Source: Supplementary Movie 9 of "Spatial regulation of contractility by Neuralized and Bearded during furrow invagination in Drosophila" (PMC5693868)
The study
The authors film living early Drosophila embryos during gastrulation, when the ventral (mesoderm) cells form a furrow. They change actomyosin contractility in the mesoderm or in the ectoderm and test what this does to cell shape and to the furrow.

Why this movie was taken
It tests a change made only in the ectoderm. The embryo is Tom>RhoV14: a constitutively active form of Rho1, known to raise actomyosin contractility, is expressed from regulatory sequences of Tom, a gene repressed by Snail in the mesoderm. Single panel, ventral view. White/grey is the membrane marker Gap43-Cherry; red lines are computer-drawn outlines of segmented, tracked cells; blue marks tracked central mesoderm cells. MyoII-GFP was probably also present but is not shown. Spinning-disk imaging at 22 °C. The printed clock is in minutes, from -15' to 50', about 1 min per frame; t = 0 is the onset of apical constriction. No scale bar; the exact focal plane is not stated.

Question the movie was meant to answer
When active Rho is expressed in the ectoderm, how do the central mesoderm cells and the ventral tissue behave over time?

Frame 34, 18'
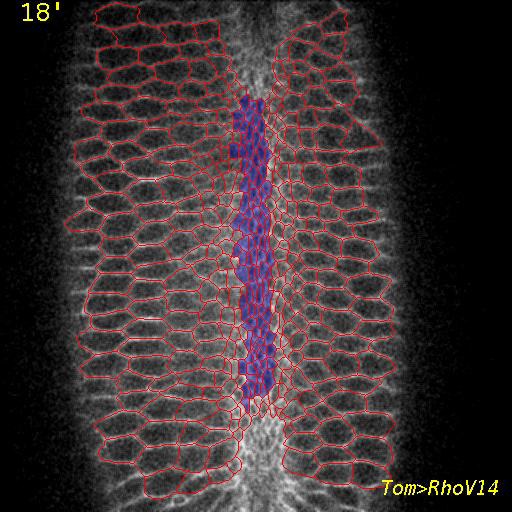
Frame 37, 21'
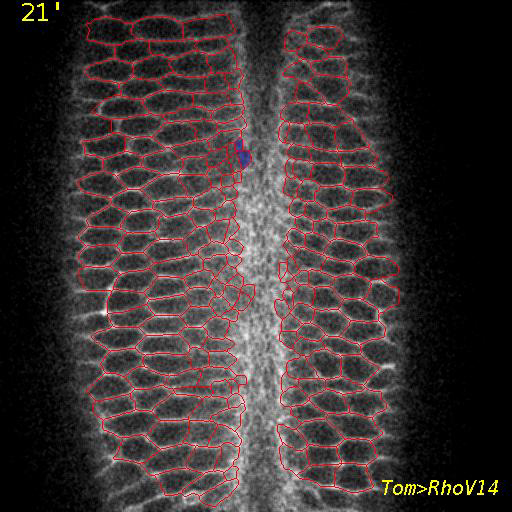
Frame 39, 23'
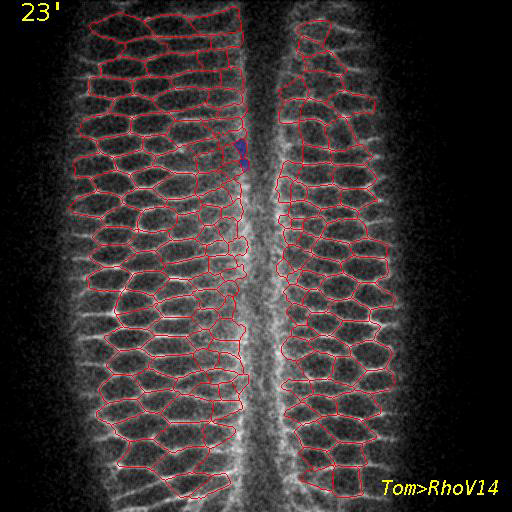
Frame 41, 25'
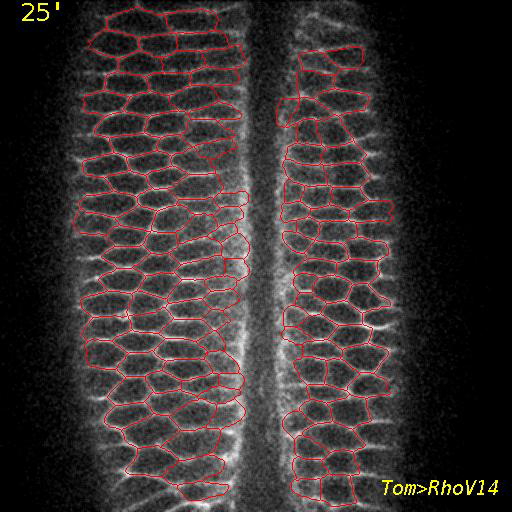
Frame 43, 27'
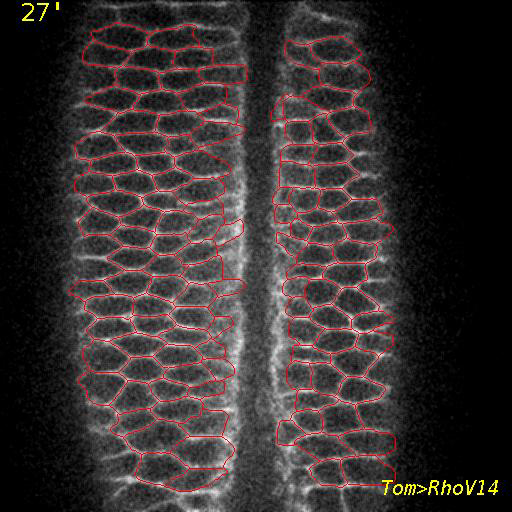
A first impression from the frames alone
The intermediate rows do not return as a gradient: a sharp size boundary appears after eversion. Frames: at 12'-20' several rows of intermediate apices separate the strip from the stretched outer cells. At 46'-50' tiny mesoderm apices lie almost directly against very broad flank cells, with only one or two rows of small cells and in places almost none. Inference: the in-between cells (probably lateral mesoderm or mesectoderm) either stayed constricted and joined the small-cell band, re-expanded into the broad class, or remained at depth. Selective re-expansion would mean that eversion sorts cells into two mechanical states, perhaps at the Snail/Tom boundary.

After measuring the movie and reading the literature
Reopened fly furrow shows abrupt cell-size border
When the belly furrow of this fly embryo pops back open, its smooth gradient of cell sizes becomes an abrupt border: in the imaged section, tracked cells at the furrow lip shrink about threefold while most tracked cells beside them grow.

What could not be tested comes first: tissue height, cell identity and tracking through the closed fold. Cause is therefore open.

When active Rho is expressed in the ectoderm, the ventral furrow forms, sinks and reopens. The first reader saw that cells grade smoothly from tiny to broad beforehand, but that tiny cells lie almost against broad ones afterwards. The pixels bear this out. At 15' medians outward from the strip are 88, 131, 182, 363, 572 and 719 px on the left; at 44' they are 96, 216, 1039 and 1004, with the right side alike. Mid-size cells per line drop from 3.0-4.1 to 0.3.

To ask where the border comes from, I followed cells from 20' to 42', accepting only those linked identically both ways. All 35 were large or nearly so at the start (474-898 px). They ended in two groups with a gap: 14 of 35 at 159-295 px and 21 of 35 at 688-1495 px. The shrinking cells lay nearer the lip, shrank smoothly and lost DV width but not AP height. All 10 small edge cells followed to 50' stayed small. The edge row thus includes former flank cells, not just leftovers of the small intermediates. In the Brd movie the same tracking gives a continuous spread, with 1 of 20, 2 of 26 and 2 of 16 cells halving.

None of the 21 tracked broad cells was a re-expanded small cell, but 52 of 73 broad cells are untracked, so selective re-expansion is disfavoured, not excluded. The original inner rows are unplaced. Non-blue cells between the same landmarks fall from 72 to 24 and 73 to 21, though one early control interval drifted by about 30% and Brd loses about half as well. Blue cells in the box rise from 71 to 112, yet blue density per length hardly changes. Relabelling after the tracking gap and hiding on the lip wall both remain possible.

The chief limit is optical. One basally chosen section was segmented, and DV-only narrowing is what tilting would produce. I claim 'smaller in section', not 'constricted'. The edge row's place near the Snail border rests on cell counts alone.

The border is seen in 2 of 2 Tom>RhoV14 embryos, one by eye. Fig 6a shows it without comment; Fig 6b and Supp Fig 9c plot only ventral cells. The nearest precedent is shrinkage of stretched flank cells after Rho1 inhibition (PMC8896829), where the centre relaxes instead. Three-dimensional tracking with Snail and single-minded reporters would decide.

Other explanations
1. Intermediates selectively re-expanded into the broad class (one of the first reader's options). Against: of the 21 tracked broad cells none came from a small cell; starts were 515-898 px. Not excluded: 52 of 73 broad cells are untracked. About 12%.

2. Intermediate rows hidden on a steep lip wall or under bulging flanks. For: single section; DV-only narrowing; non-blue cells between the same landmarks fall 72 to 24 and 73 to 21. In Brd the same count also roughly halves (104 to 55), so this loss is not specific to RhoV14. About 45%, overlapping with 3.

3. Intermediates joined the strip and were coloured blue on re-tracking. For: blue tracking was broken for about 20 min; blue in the landmark box rises 71 to 112. Against: blue per lab pixel rises only 0.366 to 0.39-0.40, so a strip that did not stretch with its flanks (AP stretch 1.44-1.57) explains it too. Total in the box is 215 before and 157 after, both with unsegmented areas (3,840 and 3,026 px), so conservation is not established. About 45%.

4. Segmentation artefact. Against: raw membranes show no mid-size rows in unlabelled parts or in the second embryo. Under 5%.

5. Lip tilt alone makes the edge row look small, without true narrowing. Not excluded; about 45%. Persistence to 50' (10 of 10) does not exclude a standing step.

6. Mitotic rounding of flank cells. May add at 46'-50', but the step is present at 39'-40'. Minor; not measured.

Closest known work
Nearest: PMC8896829 (opened, passages). After acute Rho1 inhibition, stretched flanking cells shrink back while constricted cells relax, the most stretched shrinking most. Same: flank cells shrink when furrowing fails. Left as new: here the centre stays small, the lip row shrinks about threefold and the next cells mostly enlarge, giving a sharp step.
- PMC5693868 (source; opened): same embryo, unfolding and persistently small central cells; no lip-row analysis.
- PMC4846315 (opened, passages): when the ectoderm is fixed, central cells stay constricted and ventrolateral cells stay stretched. Similar two-state pattern, without unfolding.
- PMC9081377 (opened, passages): ectoderm's role in invagination; no lip-row result found.
- PMC12951602 (opened, passages): mesectoderm-ectoderm boundary cables and mesectoderm apical constriction in normal development; a possible cause, untested here.
- PMC7717907 (opened, passages): optogenetic Rho1; nothing matching found.

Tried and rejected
- First segmentation dropped cells with broken outlines; replaced by a lower threshold with closing.
- Loose one-way tracking allows switches (it linked one blue cell to a large flank cell); replaced by two-way tracking.
- Counting cells between landmarks cannot tell hiding from relabelling. Its controls were good for frames 25-31 and 28-34 (90 to 92, 95 to 103, 79 to 79, 86 to 82) but drifted for frames 20-28 (61 to 79, 48 to 63).
- Brd: the step between rings 1 and 2 is small (1.1- to 2.7-fold from 31' on), but the step between blue and ring 1 there reaches 3.7-fold, so 'no step in Brd' is too strong. Brd tracks are few (16-26; 1 for frames 40-57).
- Brd landmark counts not relied on: few landmarks in most comparisons.
- One batch gave no output, probably a time-out.
- Correction to my first version: the histogram counts, some control times, widths and the Brd range were misquoted; the Brd movie number is corrected to 5.

